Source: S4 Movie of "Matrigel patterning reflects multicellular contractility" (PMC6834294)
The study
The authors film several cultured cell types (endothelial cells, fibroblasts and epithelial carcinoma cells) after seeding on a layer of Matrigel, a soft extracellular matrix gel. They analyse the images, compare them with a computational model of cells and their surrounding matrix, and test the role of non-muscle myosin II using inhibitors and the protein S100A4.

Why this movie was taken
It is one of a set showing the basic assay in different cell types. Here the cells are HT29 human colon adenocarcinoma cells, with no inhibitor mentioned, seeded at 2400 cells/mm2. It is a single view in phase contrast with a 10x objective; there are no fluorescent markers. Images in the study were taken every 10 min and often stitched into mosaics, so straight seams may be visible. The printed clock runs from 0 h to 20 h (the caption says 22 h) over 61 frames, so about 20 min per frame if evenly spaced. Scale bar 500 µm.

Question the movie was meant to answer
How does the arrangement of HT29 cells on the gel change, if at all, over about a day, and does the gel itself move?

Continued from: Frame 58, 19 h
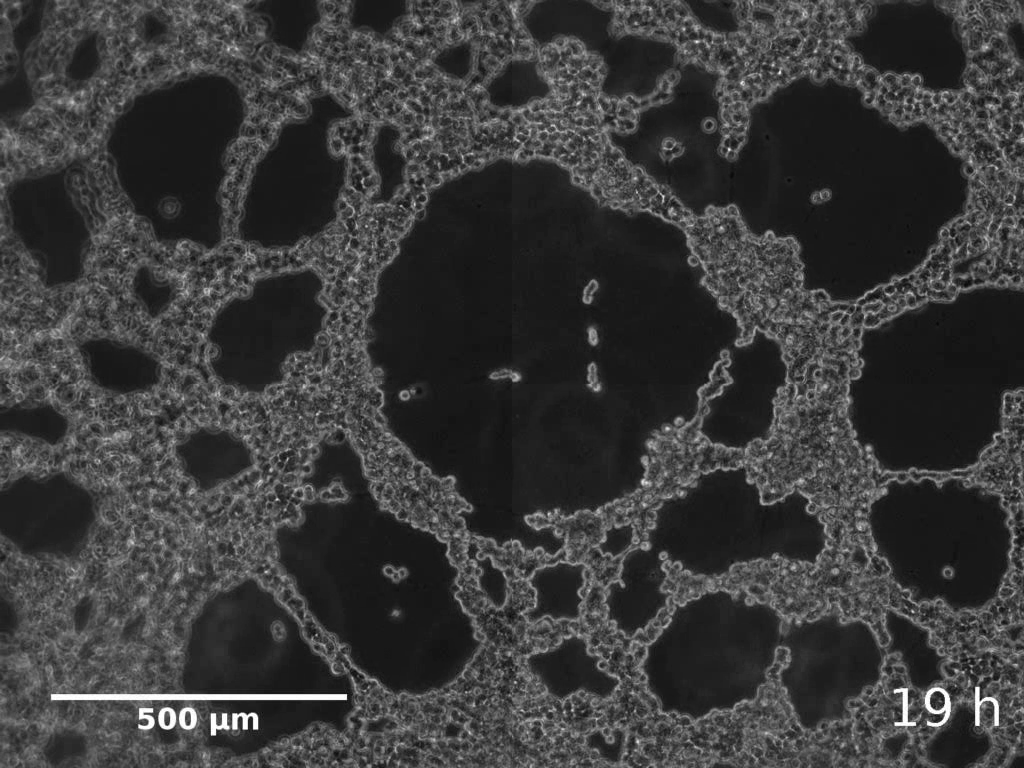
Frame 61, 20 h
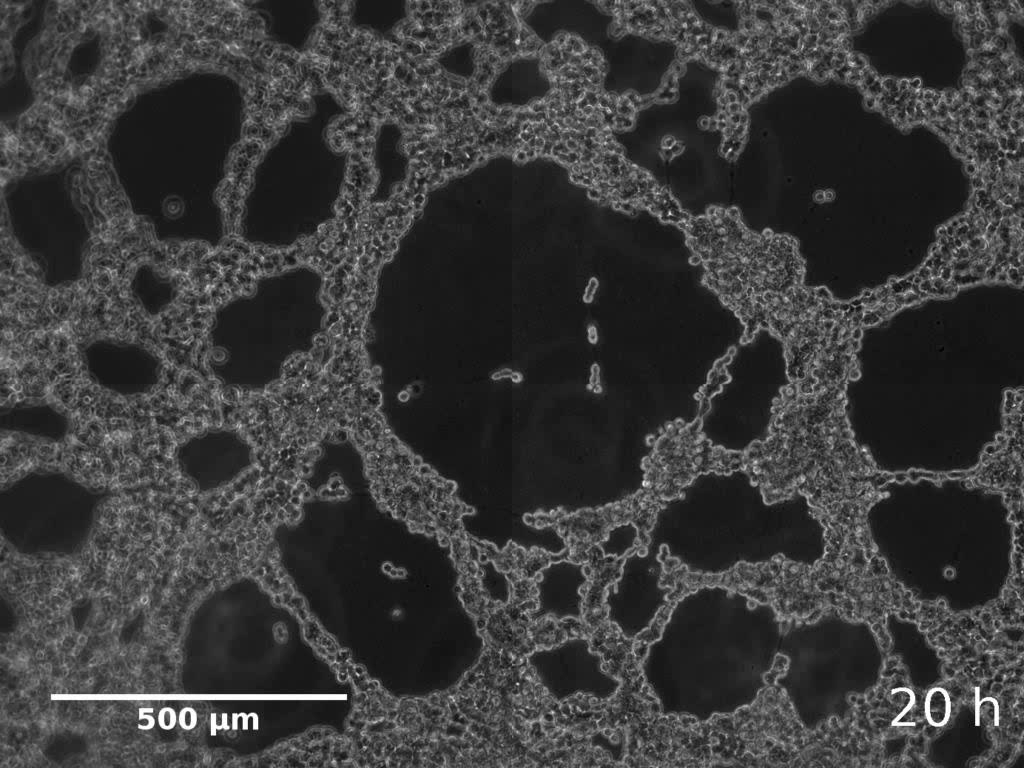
The HT29 network has essentially reached mechanical balance: over this last hour the main walls and openings keep their outlines, and any remaining change in the central opening is too small to call. Activity is now local, at free ends and single cells. The broken wall's lower stump straightens and its tip advances roughly 5-10 µm, ending within about one cell width of the opposite stub. Crawling and renewed adhesion could explain this, but I cannot confirm that the junction has re-formed. Below the central opening, one cluster extends a short finger by about a cell diameter.

The single round cell beside the upper-right finger is replaced by two smaller touching cells, one of them against the finger. It has probably divided, and a daughter now bridges the space its parent left open. The doublet seen at 19 h persists, supporting division, and the nearby trio in the lower-left opening lines up into a compact rod, probably through tighter cell-cell contacts.

The stragglers barely move, so large-scale gel motion has probably stopped. Overall, early contraction gathered the cells into a network, apparently with gel stretch, though unmarked gel leaves that an inference.

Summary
HT29 cells work here as a cohesive, contractile tissue on a soft substrate. At 0 h they form a nearly continuous layer of separate, round cells. Within the first hour they travel together and gaps open; by about 3 h they gather into packed bands around smooth openings, the central one reaching about 440 µm, without obvious spreading. Probably cadherin junctions hold the cells together while myosin II pulls on cell contacts and matrix, though neither is labelled. In the study's A431 movie, cells given blebbistatin or Y27632 end with smaller openings than untreated ones, which supports a myosin role there. Large openings grow while several smaller ones narrow or close, as expected if tension is shared across the sheet.

From 5 to 8 h contraction slows, and remodelling shifts to the thinnest walls, several of which part. Between 11 and 16 h cells in one wall are drawn into a single file, which then breaks, while the thicker walls persist. By 19-20 h the network is almost stationary, the central opening is about 630 µm at its widest, and activity is confined to free ends, small clusters and dividing cells. Contractile pull has probably come close to balance with gel resistance and adhesion.

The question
The movie answers the first part clearly and the second partly. The HT29 layer becomes a network of cell bands: cell-free area rises from a few percent to about 35% by 3 h and levels off near 50%, while about 70 openings merge or close to leave fewer than 30.

Gel movement is likely but unproven. In the first hour round cells move together at up to about 30 µm per 20 min, with regional differences that uniform stage drift cannot explain. Between 1 and 3 h isolated groups in the central opening diverge, the outer ones most, as on a stretching substrate. From 3 to 20 h the middle pair and chain stay roughly 140 µm apart, while groups near the rim still move outward until about 16 h, and two specks on bare gel creep only 8-10 µm between 16 and 19 h. Gel deformation therefore probably became local and then nearly stopped. Crawling could contribute, and there are no deliberate gel markers or HT29 inhibitor test here to separate the causes.

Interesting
1. Broken links differ in recoil. After the thin wall breaks, its lower stump stays extended and by 20 h nearly reaches the opposite stub, whereas the upper-right strand shortens and leaves a thin dark line across the gel to the opposite rim. That line could be aligned matrix or a cell residue; matrix tracks could guide repair. The difference is clear, the cause uncertain. Laser cutting with labelled laminin and integrin blocking would test it.

2. Small straggler groups become smooth, elongated rods by 19-20 h, including the trio in the lower-left opening. Tighter junctions or early epithelial polarity could explain this. I am fairly sure of the shape change, but not of polarity. E-cadherin, ZO-1 and apical-marker staining, with E-cadherin blocking, would test it.

3. Isolated cells and pairs gain cells at about 10, 15, 19 (twice) and 20 h, probably by dividing. In the last case a daughter touches a finger its parent had not reached. Growth may thus reinforce strands after contraction slows, but that role is a guess. A nuclear reporter, and a mitotic inhibitor added late, would test it.

